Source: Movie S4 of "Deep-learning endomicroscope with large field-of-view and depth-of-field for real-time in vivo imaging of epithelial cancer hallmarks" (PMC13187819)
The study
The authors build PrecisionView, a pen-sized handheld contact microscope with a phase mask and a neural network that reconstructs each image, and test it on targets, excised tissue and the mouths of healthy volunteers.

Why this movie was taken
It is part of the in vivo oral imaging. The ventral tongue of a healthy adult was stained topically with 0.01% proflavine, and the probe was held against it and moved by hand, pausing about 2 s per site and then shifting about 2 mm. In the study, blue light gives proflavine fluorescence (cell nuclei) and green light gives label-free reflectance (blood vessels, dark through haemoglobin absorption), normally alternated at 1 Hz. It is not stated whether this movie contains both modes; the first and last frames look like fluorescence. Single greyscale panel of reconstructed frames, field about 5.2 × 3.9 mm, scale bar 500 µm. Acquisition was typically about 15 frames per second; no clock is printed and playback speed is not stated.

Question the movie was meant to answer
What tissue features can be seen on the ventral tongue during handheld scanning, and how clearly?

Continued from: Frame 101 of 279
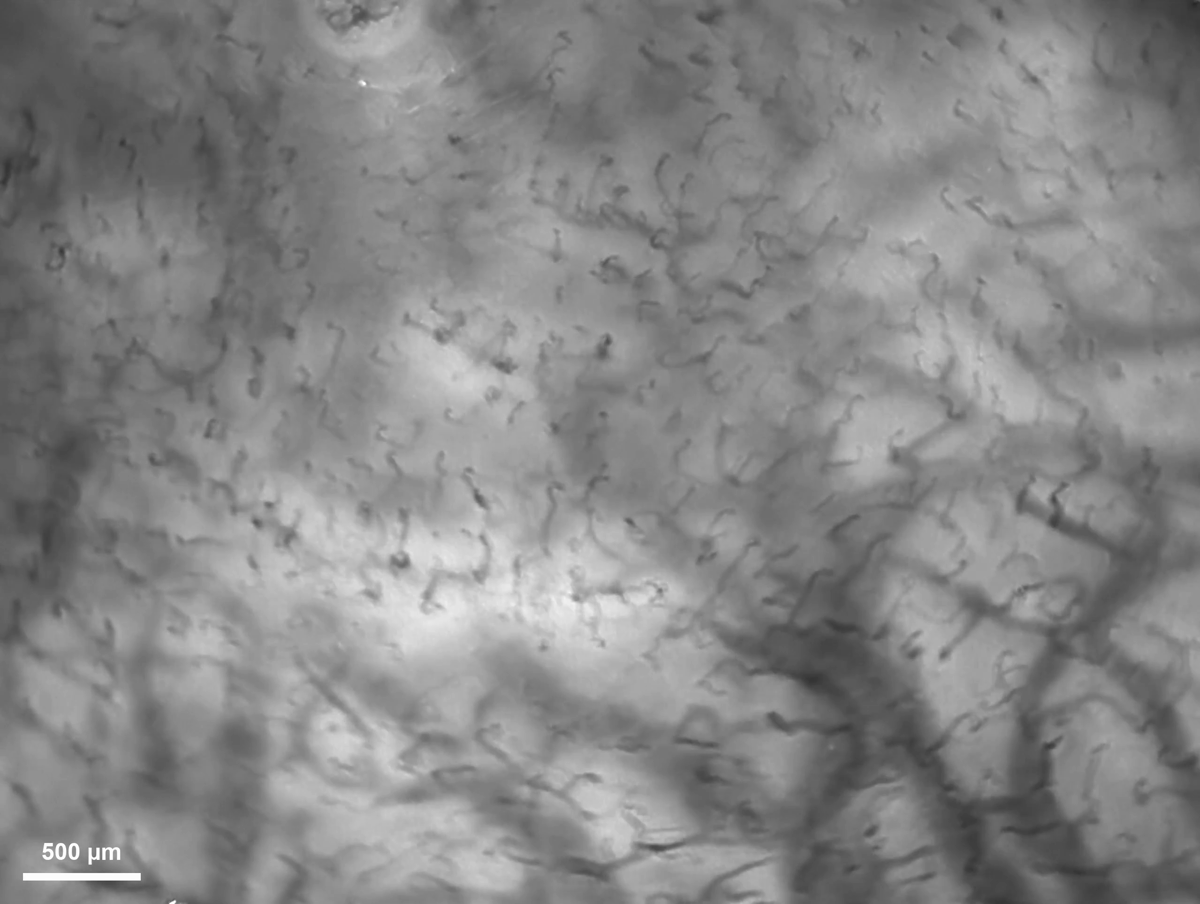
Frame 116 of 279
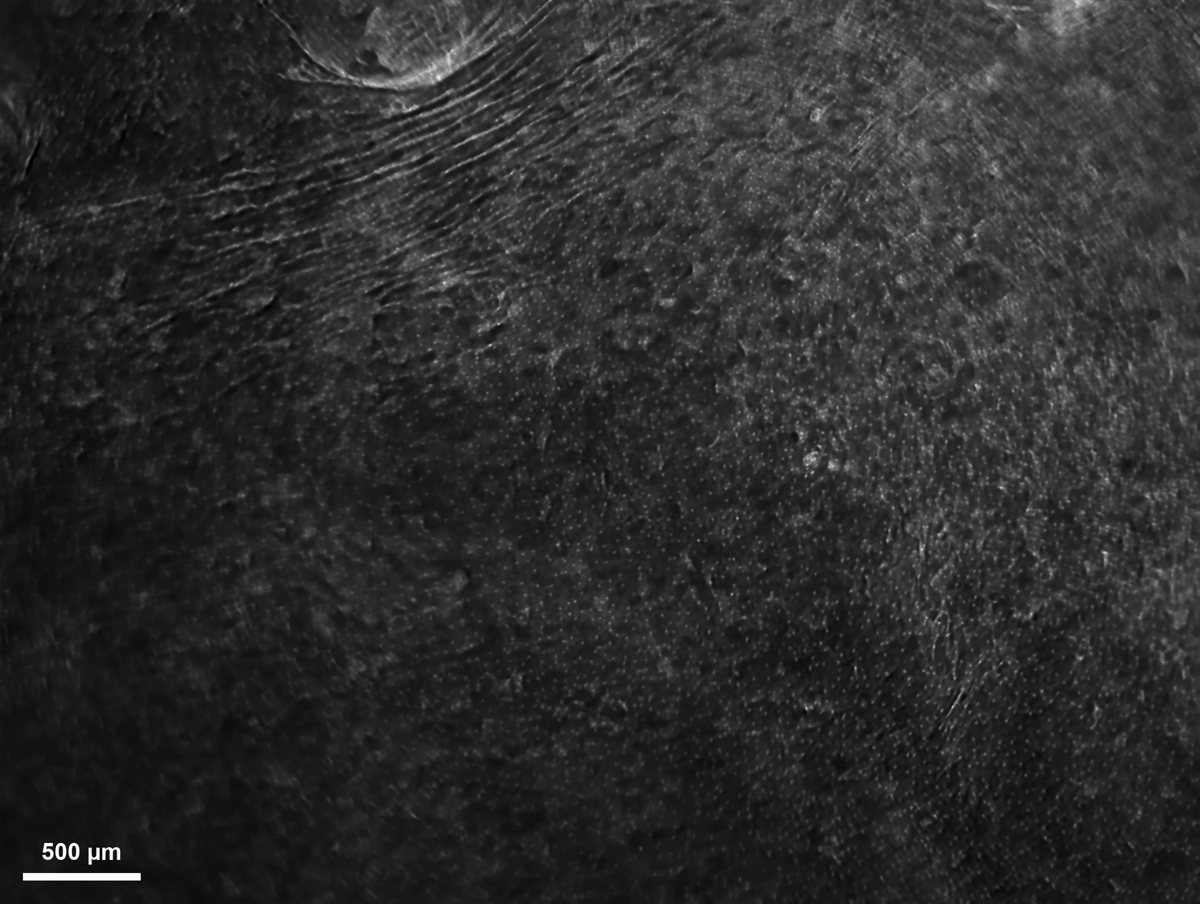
The surface epithelium is now nearly still, and its cells form one continuous sheet over the loops that had just stayed filled. Proflavine marks separate nuclei from the right side across the centre and into the lower central mucosa, with the spacing of broad, flattened cells and no crowded cluster. The lowest nuclei smear briefly and then sharpen in place while the central bright cluster holds position, so motion there was local and the sheet was not lastingly displaced. The far lower-left corner still shows haze rather than nuclei, so its cells remain unjudged.

Creases, some 1–2 mm long, sweep past the rounded structure and curve beneath its bright rim without spreading or relaxing. The soft mucosa is probably gathered into ridges where it bends around a raised obstacle, with dye pooling along the margin. The structure's smooth face shows no clear nuclei, which weakens my papilla reading somewhat; a fold edge, such as a fringe of the plica fimbriata, or a trapped bubble also fits.

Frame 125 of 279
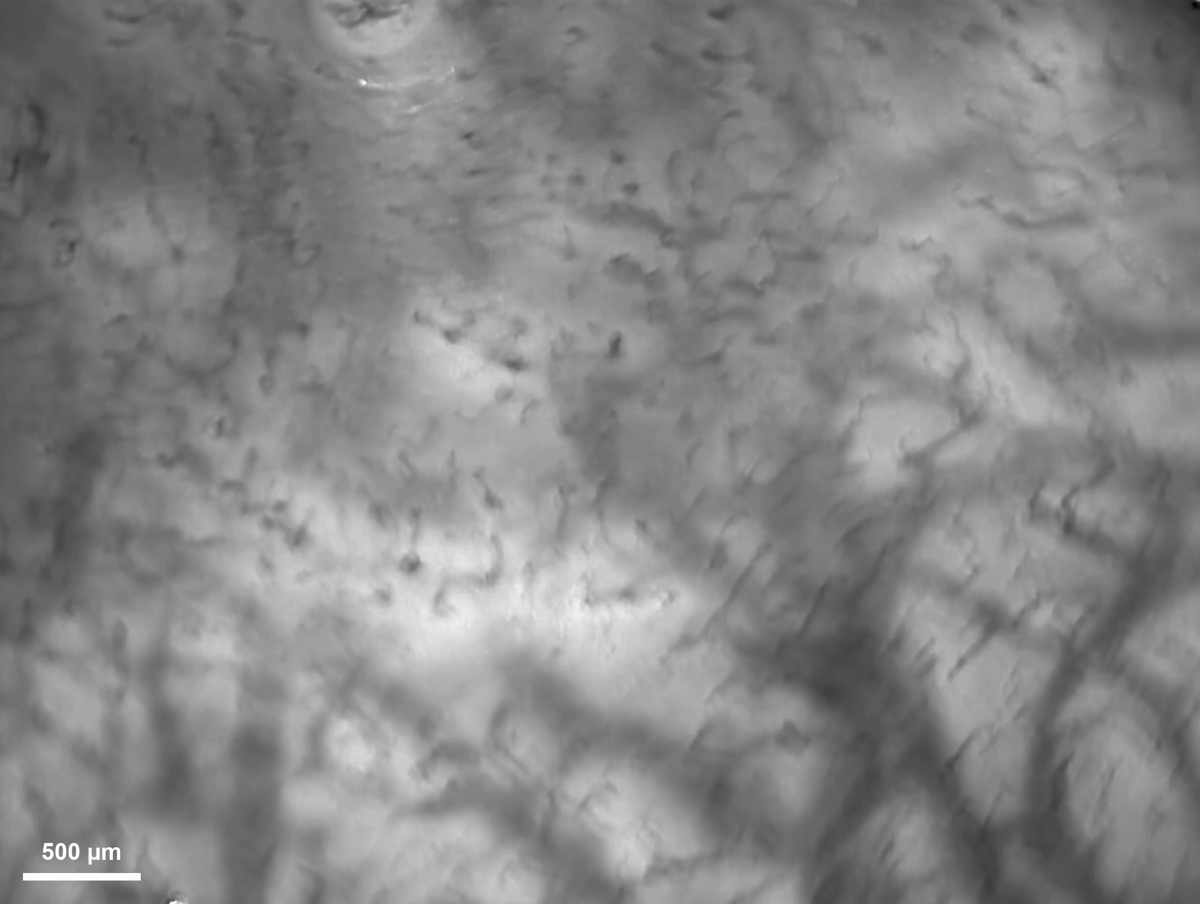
The blood supply stays filled as the mucosa pauses, then part of the sheet starts to slide and carries its capillaries along. After the return to reflectance, the loops hold calibre and position to within tens of micrometres. Below the row of loops in the left-central mucosa, a nearly straight vessel about 0.5 mm long looks sharper than the venous trunks, so it probably lies in the subpapillary layer that feeds or drains loops.

At the end, loops over the lower-right mesh smear into parallel oblique streaks, while those farther left soften mostly without a shared direction. Capillaries therefore take part in the uneven motion seen earlier at the surface, probably because papillae interlock with the epithelium. Simultaneous defocus is likely, and lasting strain is not shown.

The rounded structure's contents are dark and tangled in reflectance, which favours a papilla or fold with its own capillary tuft, but its bright glint and concentric arcs keep a bubble possible.

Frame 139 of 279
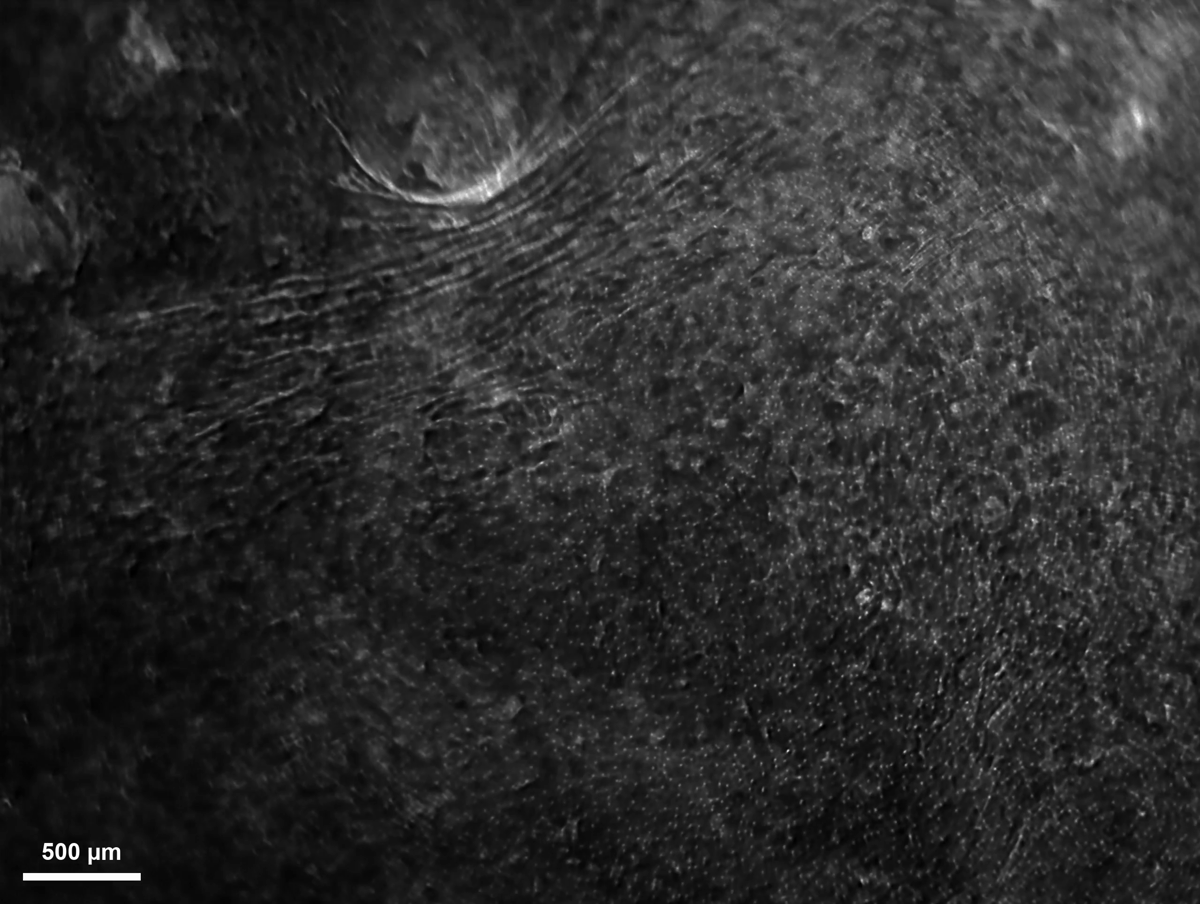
The mucosa slides, carrying epithelium and capillaries together, then settles with the vessels still filled. In reflectance, papillary loops sharpen into intact hairpins, including over the lower-right mesh. The oblique streaks there were therefore transient motion rather than lasting strain. Loops elsewhere then smear along the travel direction, and both loops and rounded structure advance by a few tenths of a millimetre. In early proflavine view, the central bright cluster and the structure's rim move another 0.15–0.2 mm, then stop together.

As motion ends, separate, widely spaced nuclei reappear across the right and lower-central mucosa and reach farther toward the lower left, supporting continuous squamous epithelium there. The far corner remains unresolved.

Creases keep wrapping the rounded structure as it moves, so it is attached to, or trapped against, the surface. Its textured face and two other pale patches entering nearby modestly favour raised folds or papillae, though mucus and a trapped bubble remain possible.

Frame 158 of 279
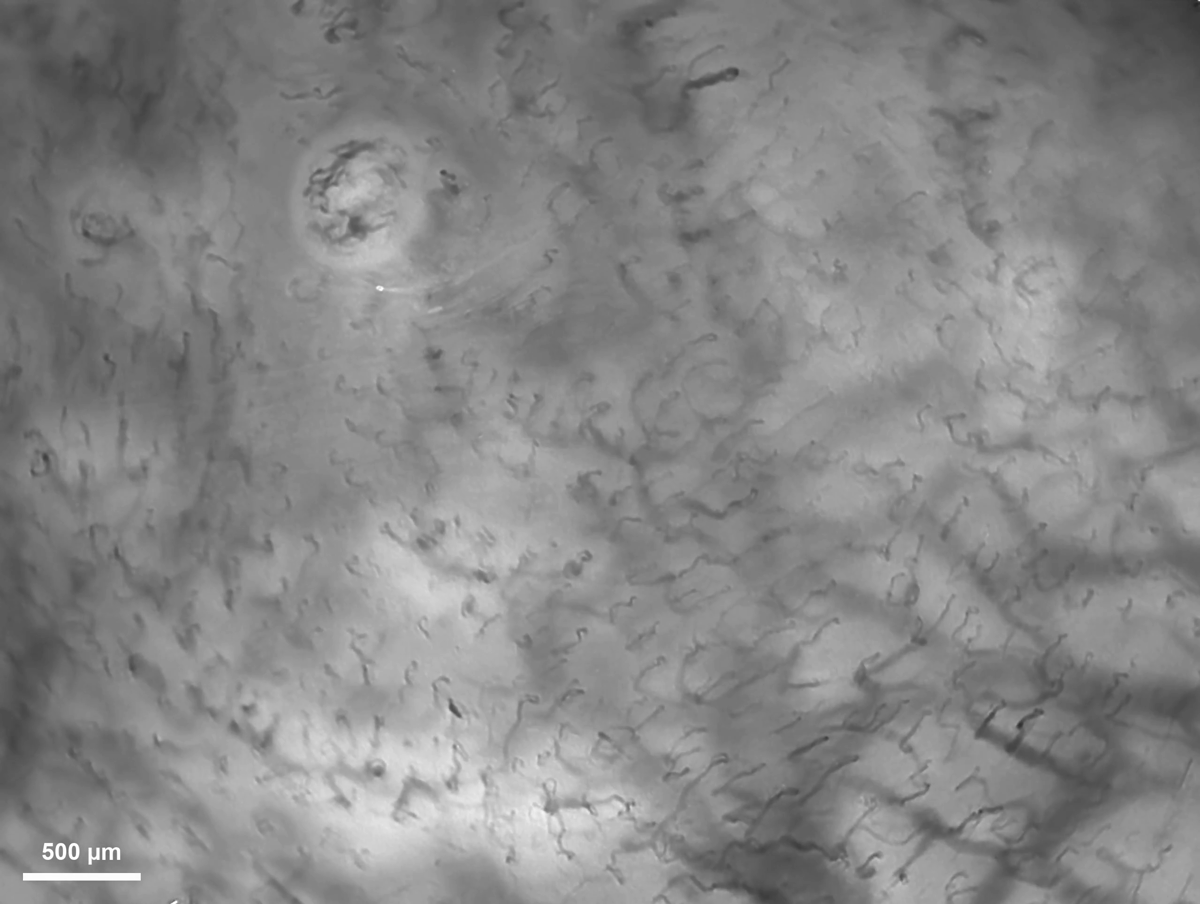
The mucosa is being dragged in two successive directions, and its capillary bed stays filled throughout. In proflavine view, the bright surface cluster and the rounded structure's rim move about 0.2 mm together. Nuclei smear and then partly sharpen. In reflectance, loops and deep trunks then slide roughly at right angles to that, by some 0.2–0.3 mm. They travel by similar amounts on both sides, so the vascular bed moves largely as one piece.

Papillary loops blur and recover without a clear change in calibre. By the end, small hooks resolve even in the zone below the rounded structure that had looked almost avascular, so that mucosa is perfused and was probably out of focus.

The rounded structure's dark, tangled contents move in step with these vessels, which favours a raised papilla or fold with its own capillary tuft. The wet glint beside it moves only about half as far. That glint lies along the dyed rim, so the outer surface is probably lagging behind the capillaries, with the soft tissue between them taking up roughly 0.1 mm of shear. A reflection that simply slides over a curved surface is the alternative.

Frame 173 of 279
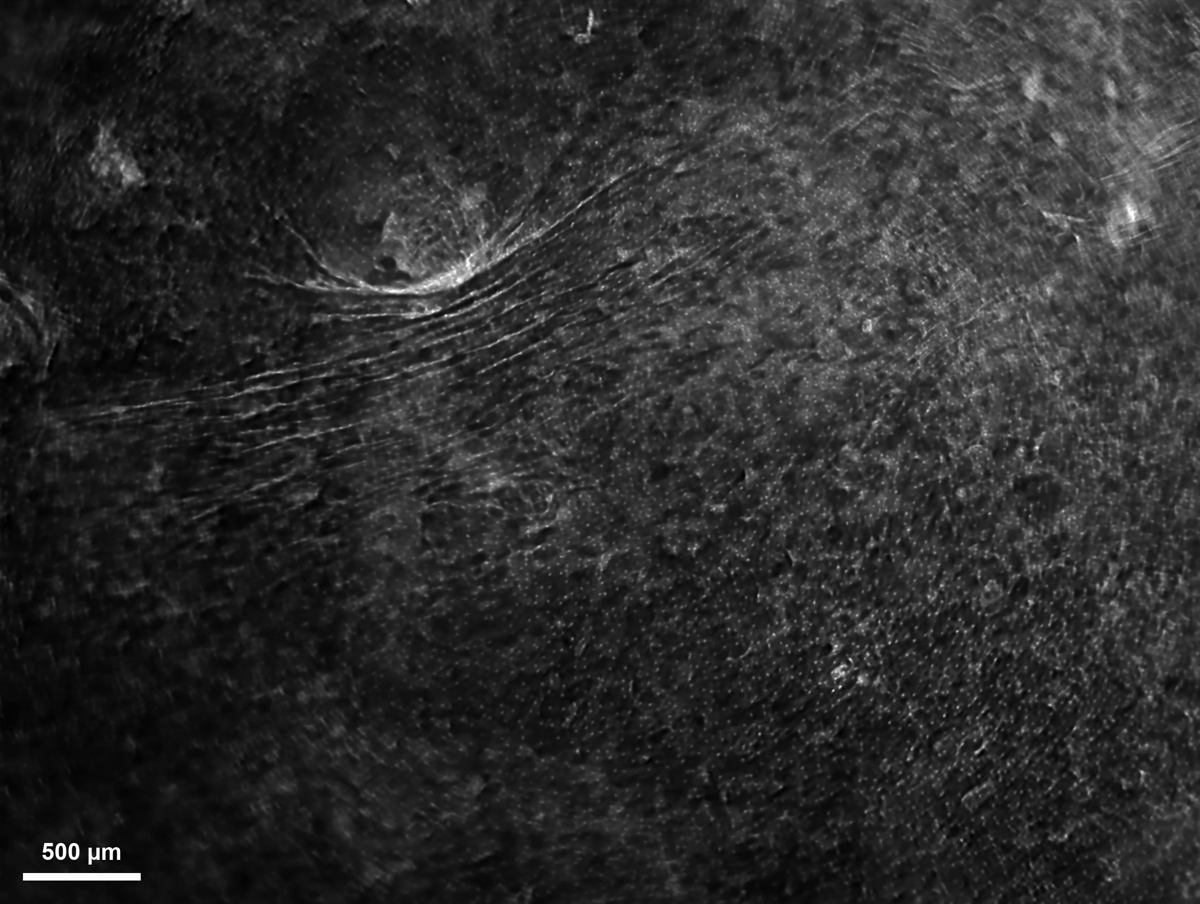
The mucosa pauses again, letting the epithelium be read above capillary loops that had just stayed filled and in place in reflectance. Once proflavine marks the surface, closely and evenly spaced separate nuclei extend through the central and right mucosa and along the ridges, with no crowded cluster. The bright cluster and creases hold position. Near the lower left, nuclei stay smeared or hazy, so local motion or poor focus still hides cells there while their neighbours are point-like.

The creases bend around the rounded structure and stay put while the sheet is still, so the surface is probably held in a fold rather than relaxing elastically between drags. Reflectance arcs match these creases, yet at the mode switch the textured, dyed patch lies about 0.4 mm to one side of the dark vascular-looking tangle. The patch sits in the stained surface and the tangle in the tissue beneath. After the sideways drag the two layers may be offset, so the patch could be mucus, loosened cells or part of the structure's own covering. Faint dots beside it may be nuclei, modestly favouring an epithelium-covered elevation over a bubble.

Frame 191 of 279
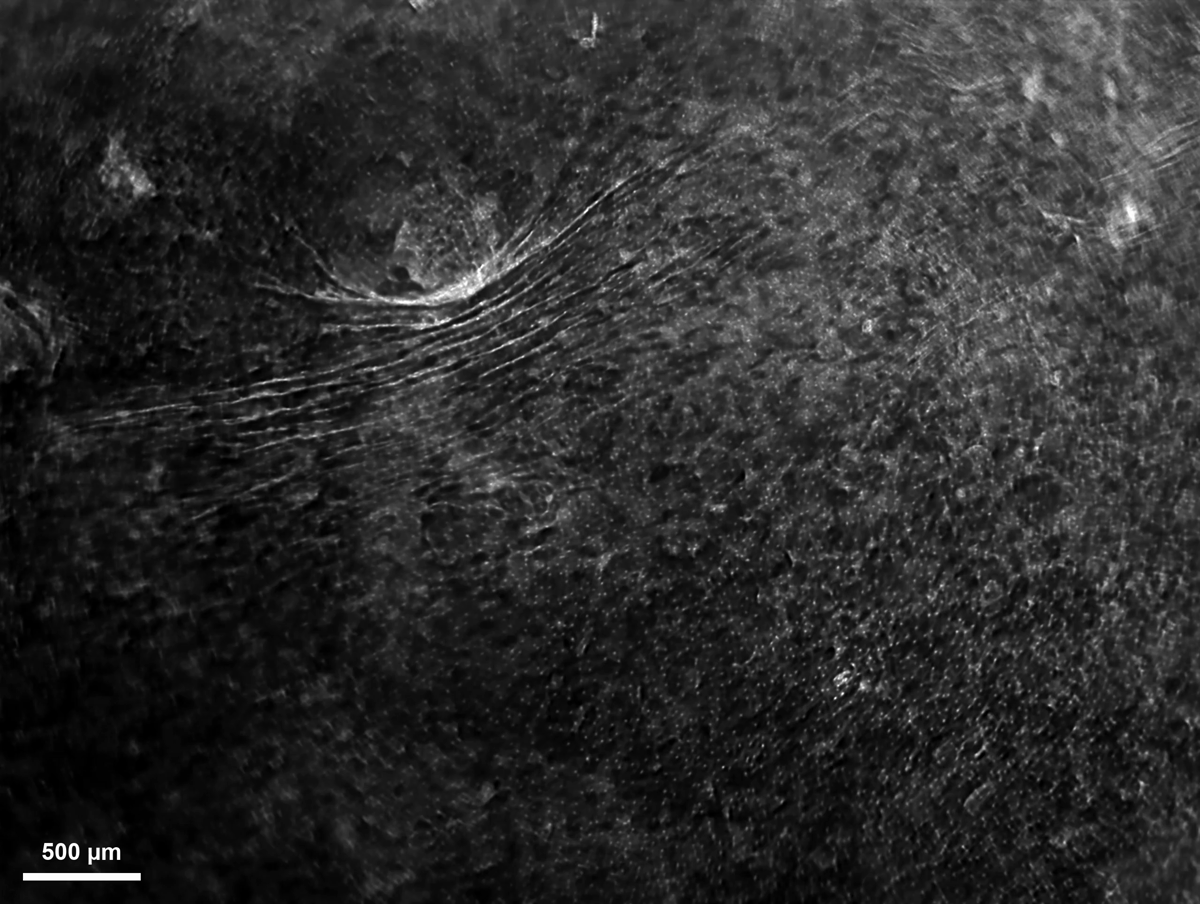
The capillary bed slides beneath a surface that stays held. When reflectance returns, loops and trunks lie about 0.2 mm from where they were last seen, although nuclei on the right and centre had not moved at all in between. Over this view the vessels then drift back by about 0.13 mm, in step on both sides, with calibre kept. The right and central nuclei reappear in exactly the same place. The outer cells are therefore probably gripped by the probe while the tongue shifts under them, and the epithelium and papillae between take up the shear. That shear is about as large as the epithelium is thick: by optical coherence tomography the ventral tongue's covering averages about 0.12 mm [PMC7602587] or 0.24 mm [PMC6787684]. Some slip between loosened outer cells is also possible.

The shift explains why the dyed, textured patch now overlaps the structure's pale halo, having lain to one side of the dark tangle: the tangle moved, not the patch.

Beside the rounded structure the surface is less firmly held. Its rim and a pale patch to its left creep about 50 µm toward the creases, whereas the outer crease ends have hardly moved. The creases between look sharper and more tightly gathered, so soft epithelium is probably buckling as a raised obstacle pushes against it, although better focus could contribute.

Nuclei stay widely spaced through the centre and right, with no crowding; those at lower left remain faint or smeared.

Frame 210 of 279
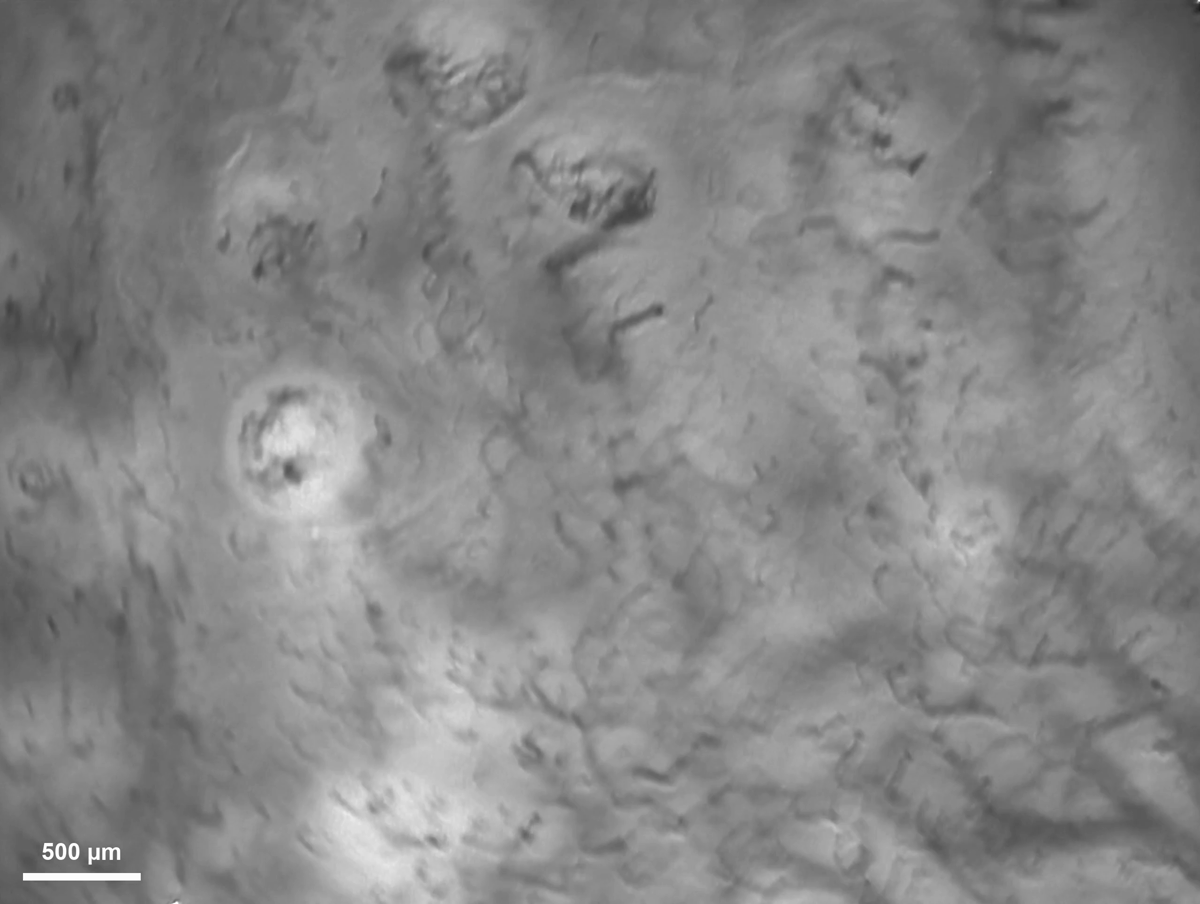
The probe drags the mucosa into a new area and reveals that the rounded structure is one of several. In proflavine view, its rim, the neighbouring pale patch and the bright surface clusters travel about 0.7 mm together, so this stretch slides as one sheet while nuclei smear along the path. The crease bundle fades along with the nuclei while everything is moving, so blur alone could account for it and the folds need not have relaxed. Bright dyed bands come into view at the upper edge as the drag ends.

After the switch to reflectance, the vessels glide a further 0.3 mm, and at least three more rounded elevations, roughly 0.4–0.6 mm across, carry dark, coiled vessels. A thick vessel runs obliquely to one of them, probably feeding or draining its tuft. This repetition makes a trapped bubble much less likely. They are probably vascularised papillae, perhaps fungiform papillae near the tongue margin, or fimbriated fold tips. Their size fits fungiform papillae, which average 0.56 mm across on the human tongue [PMC6611804]. Their discrete borders and the ordinary loops between them favour normal anatomy over neoplastic vessels.

Loops then sharpen as motion slows, and the venous mesh stays filled.

